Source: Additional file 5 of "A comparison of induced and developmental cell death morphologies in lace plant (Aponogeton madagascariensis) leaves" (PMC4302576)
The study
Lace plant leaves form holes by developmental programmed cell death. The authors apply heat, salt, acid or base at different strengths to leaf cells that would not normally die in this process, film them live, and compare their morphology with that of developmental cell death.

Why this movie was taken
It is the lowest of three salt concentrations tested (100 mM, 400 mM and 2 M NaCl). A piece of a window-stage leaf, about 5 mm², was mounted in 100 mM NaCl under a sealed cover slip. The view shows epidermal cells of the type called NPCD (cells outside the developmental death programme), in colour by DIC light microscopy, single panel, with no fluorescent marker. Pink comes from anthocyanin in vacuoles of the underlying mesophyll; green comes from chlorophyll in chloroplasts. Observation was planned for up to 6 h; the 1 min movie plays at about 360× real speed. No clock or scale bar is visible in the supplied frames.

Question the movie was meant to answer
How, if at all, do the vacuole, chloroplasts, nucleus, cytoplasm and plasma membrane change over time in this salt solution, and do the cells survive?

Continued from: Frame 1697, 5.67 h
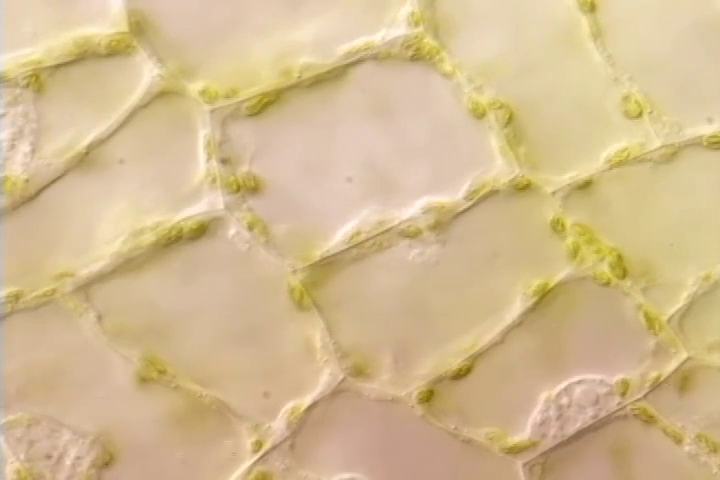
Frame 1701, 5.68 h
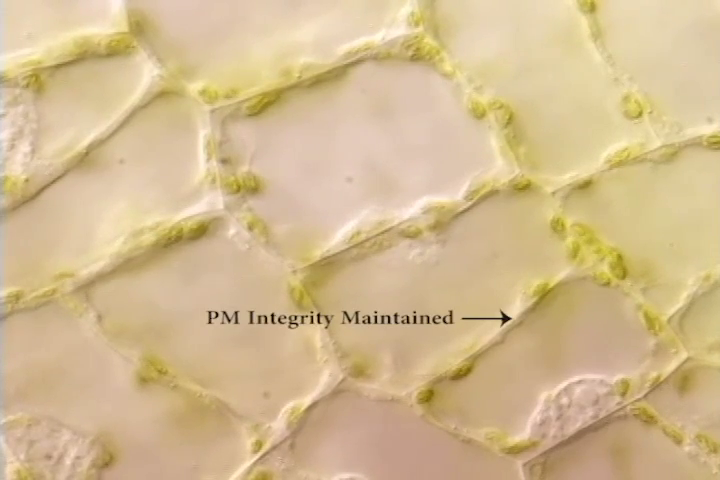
The cells do not visibly change over this half-minute or so. What is new is the authors' label, "PM Integrity Maintained", pointing to the wall between the lower right cell and its upper left neighbour. No gap opens there and chloroplasts still lie against the wall, so the protoplasts apparently stay pressed outward. In the authors' 400 mM treatment, by contrast, membranes stand well away from the walls with strands crossing the gap, so such retraction would be easy to see here. This is expected if the vacuolar sap is more concentrated than 100 mM NaCl: turgor falls but is not lost.

Lack of plasmolysis does not by itself prove an intact membrane, because a leaky one would not sustain osmotic shrinkage either. The ordered peripheral cytoplasm, clear vacuoles and smooth-edged dome make leakage less likely, and the early streaming showed living cells. I leaned too much on the lasting pink, which reports mesophyll vacuoles below rather than these epidermal membranes.

Wrinkled but green chloroplasts in intact-looking cells, with streaming close to rest, fit sublethal stress.

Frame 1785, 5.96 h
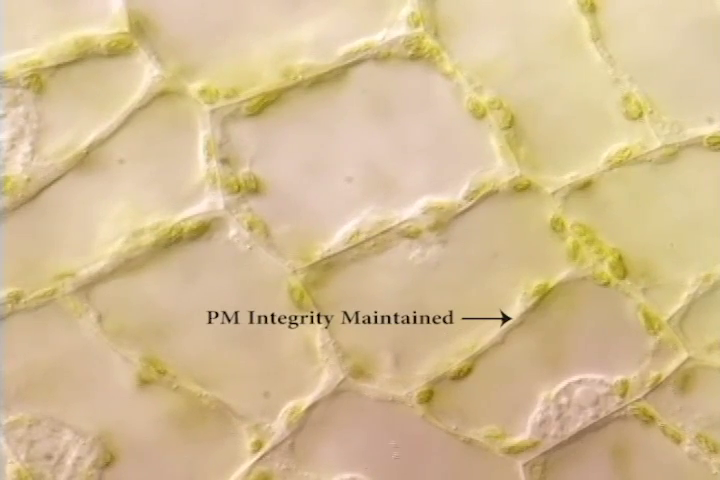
The cells show almost no change over these roughly 17 minutes. Chloroplasts, the vesicle-filled dome in the lower right cell and the granules along the walls keep their places, while the picture keeps its usual fine fluctuation, so this is a running recording of nearly motionless cells. In water, untreated cells of the same type are still streaming at this age, so the stillness is probably a response to salt, although one movie of each is a thin comparison.

The structure is otherwise intact. The protoplasts stay against their walls, probably because the sap remains more concentrated than the salt, and the vacuoles show no collapse. Some chloroplasts are wrinkled but green. I could not follow a nucleus with confidence.

These features suit stressed cells that have probably survived, but without late transport or a viability test, survival is inferred from structure. Arrested streaming with an intact vacuole could also be an early step toward death that six hours is too short to reveal.

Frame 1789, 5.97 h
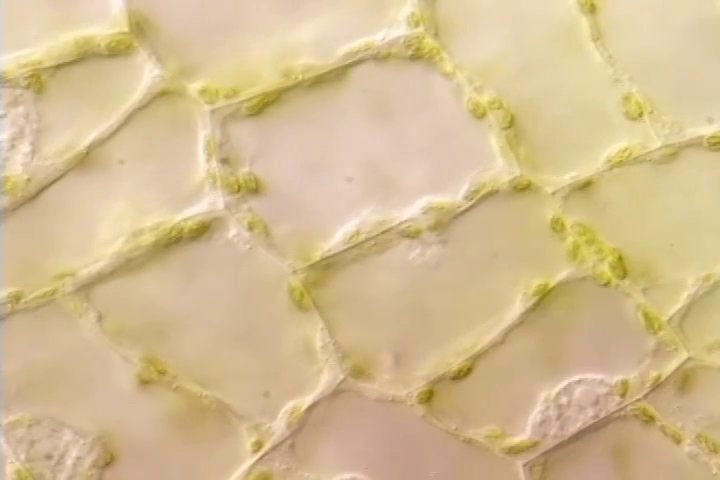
The cells show no measurable change over this half-minute or so; only the authors' label disappears. Chloroplasts, the granular clump below the central cell's lower wall and the vesicle-filled dome in the lower right cell keep their places and outlines. A few isolated specks differ, including one over the vacuole of the cell to the left, but single specks could be particles passing through focus and are not evidence of streaming.

With the label gone, cytoplasm and chloroplasts still lie along the wall it marked, with no gap on either side. This fits protoplasts kept against their walls by remaining turgor, probably because the sap is still more concentrated than 100 mM NaCl. Sublethal stress with probable survival remains the best reading, but late transport is still undemonstrated.

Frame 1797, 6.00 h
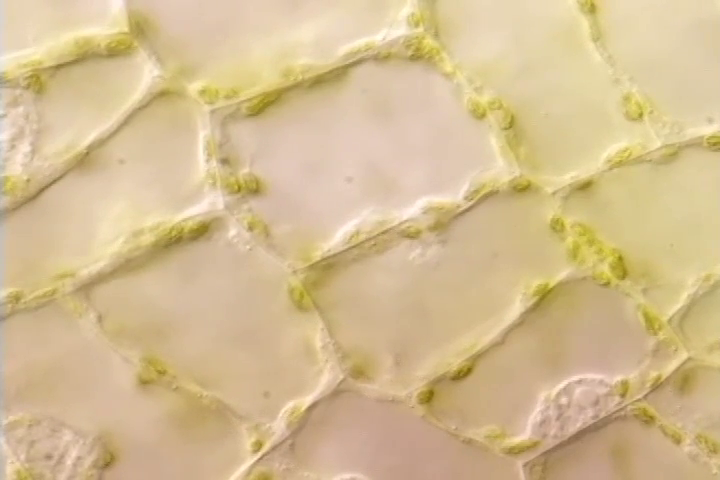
The cells show no measurable change over these last two minutes or so, and the movie reaches its planned six hours without chloroplast travel resuming. The chloroplast cluster between the right-hand cells, the granular clump below the central cell's lower wall and the vesicle-filled dome all keep their places. So short an interval cannot tell arrested from very slow streaming, but it closes more than three hours in which chloroplasts hardly travelled.

The cells therefore end with cytoplasm and chloroplasts still lining the walls around large, clear vacuoles, without obvious plasmolysis or collapse. Their sap probably stayed concentrated enough to hold turgor against 100 mM NaCl. The ridged chloroplast at the central cell's left wall remains green and whole, so the visible damage looks sublethal. Survival is the best reading, but it rests on structure and early streaming; late transport, viability and the fate of the nucleus are not shown.

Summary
Each epidermal cell is a large vacuole ringed by thin cytoplasm. Vacuolar solutes draw in water and press the protoplast against its wall, while streaming, driven by actin and myosin in plants generally, moves organelles. In 100 mM NaCl the protoplasts stayed against their walls, probably because the sap remained more concentrated than the salt.

The main change is that streaming fades. Chloroplasts regroup along whole walls until about 1.45 h; motion then falls about threefold in all cells by 1.60 h and dwindles almost to rest by 2.4 h, staying so to 6.00 h. Untreated cells filmed in water keep streaming for six hours. Granular aggregates drift in the central cell from about 0.1 h, are labelled by about 1.30 h, and the last one reaches the upper wall by 3.07 h. In the cell to the left, a cytoplasmic bridge draws back to the wall between about 3.3 and 4.2 h, partly obscured by a focus change. Fine cytoplasm still shifts until 4.97 h, and the authors mark some chloroplasts as wrinkled at 4.98 h.

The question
The movie answers partly. The vacuoles stay large, with aggregates and transvacuolar strands labelled by the authors (3.88 h), but no collapse. Chloroplasts stop travelling and some become ridged, yet stay green (compare 0.00 with 5.48 h). Cytoplasm redistributes early, then hardly moves. No protoplast clearly leaves its wall, unlike in 400 mM salt, and this fits the label "PM Integrity Maintained" (5.68 h), although an absent gap does not prove an intact membrane. I could not follow a nucleus with confidence. Survival is clear while streaming is vigorous and probable at 6.00 h from intact structure; neither late transport nor a viability test is shown.

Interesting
Streaming fades in all cells together while their structure stays intact (1.45 to 2.4 h). Over six minutes the organelle pattern at first changes greatly (correlation 0.6 to 0.7), but later hardly at all (0.99). Salt could have cut ATP or disturbed actin, and streaming also stops in lace plant developmental death [PMC3118178], so this may be protective rest or an early step toward death. I am confident that motion falls in the movie, less so of its cause, because a changed playback rate would look similar. Unedited recordings, an actin marker and a return to fresh water would test it.

The aggregates are present from the first minutes, before streaming slows (0.1 to 1.45 h), and similar ones form in water. They are therefore probably ordinary vacuolar contents rather than salt damage, although salt could still add to them. Counting them per cell in salt and water, with a tonoplast marker, would decide.

Vesicle-rich cytoplasm in the lower right cell looks shorter and rounder at 3.94 h than at 2.38 h, and stays so. Weaker actin tension could let it round up, or it may surround a nucleus, but a focus change at 3.20 to 3.40 h explains part of it. A DNA dye and z-stacks would separate these.

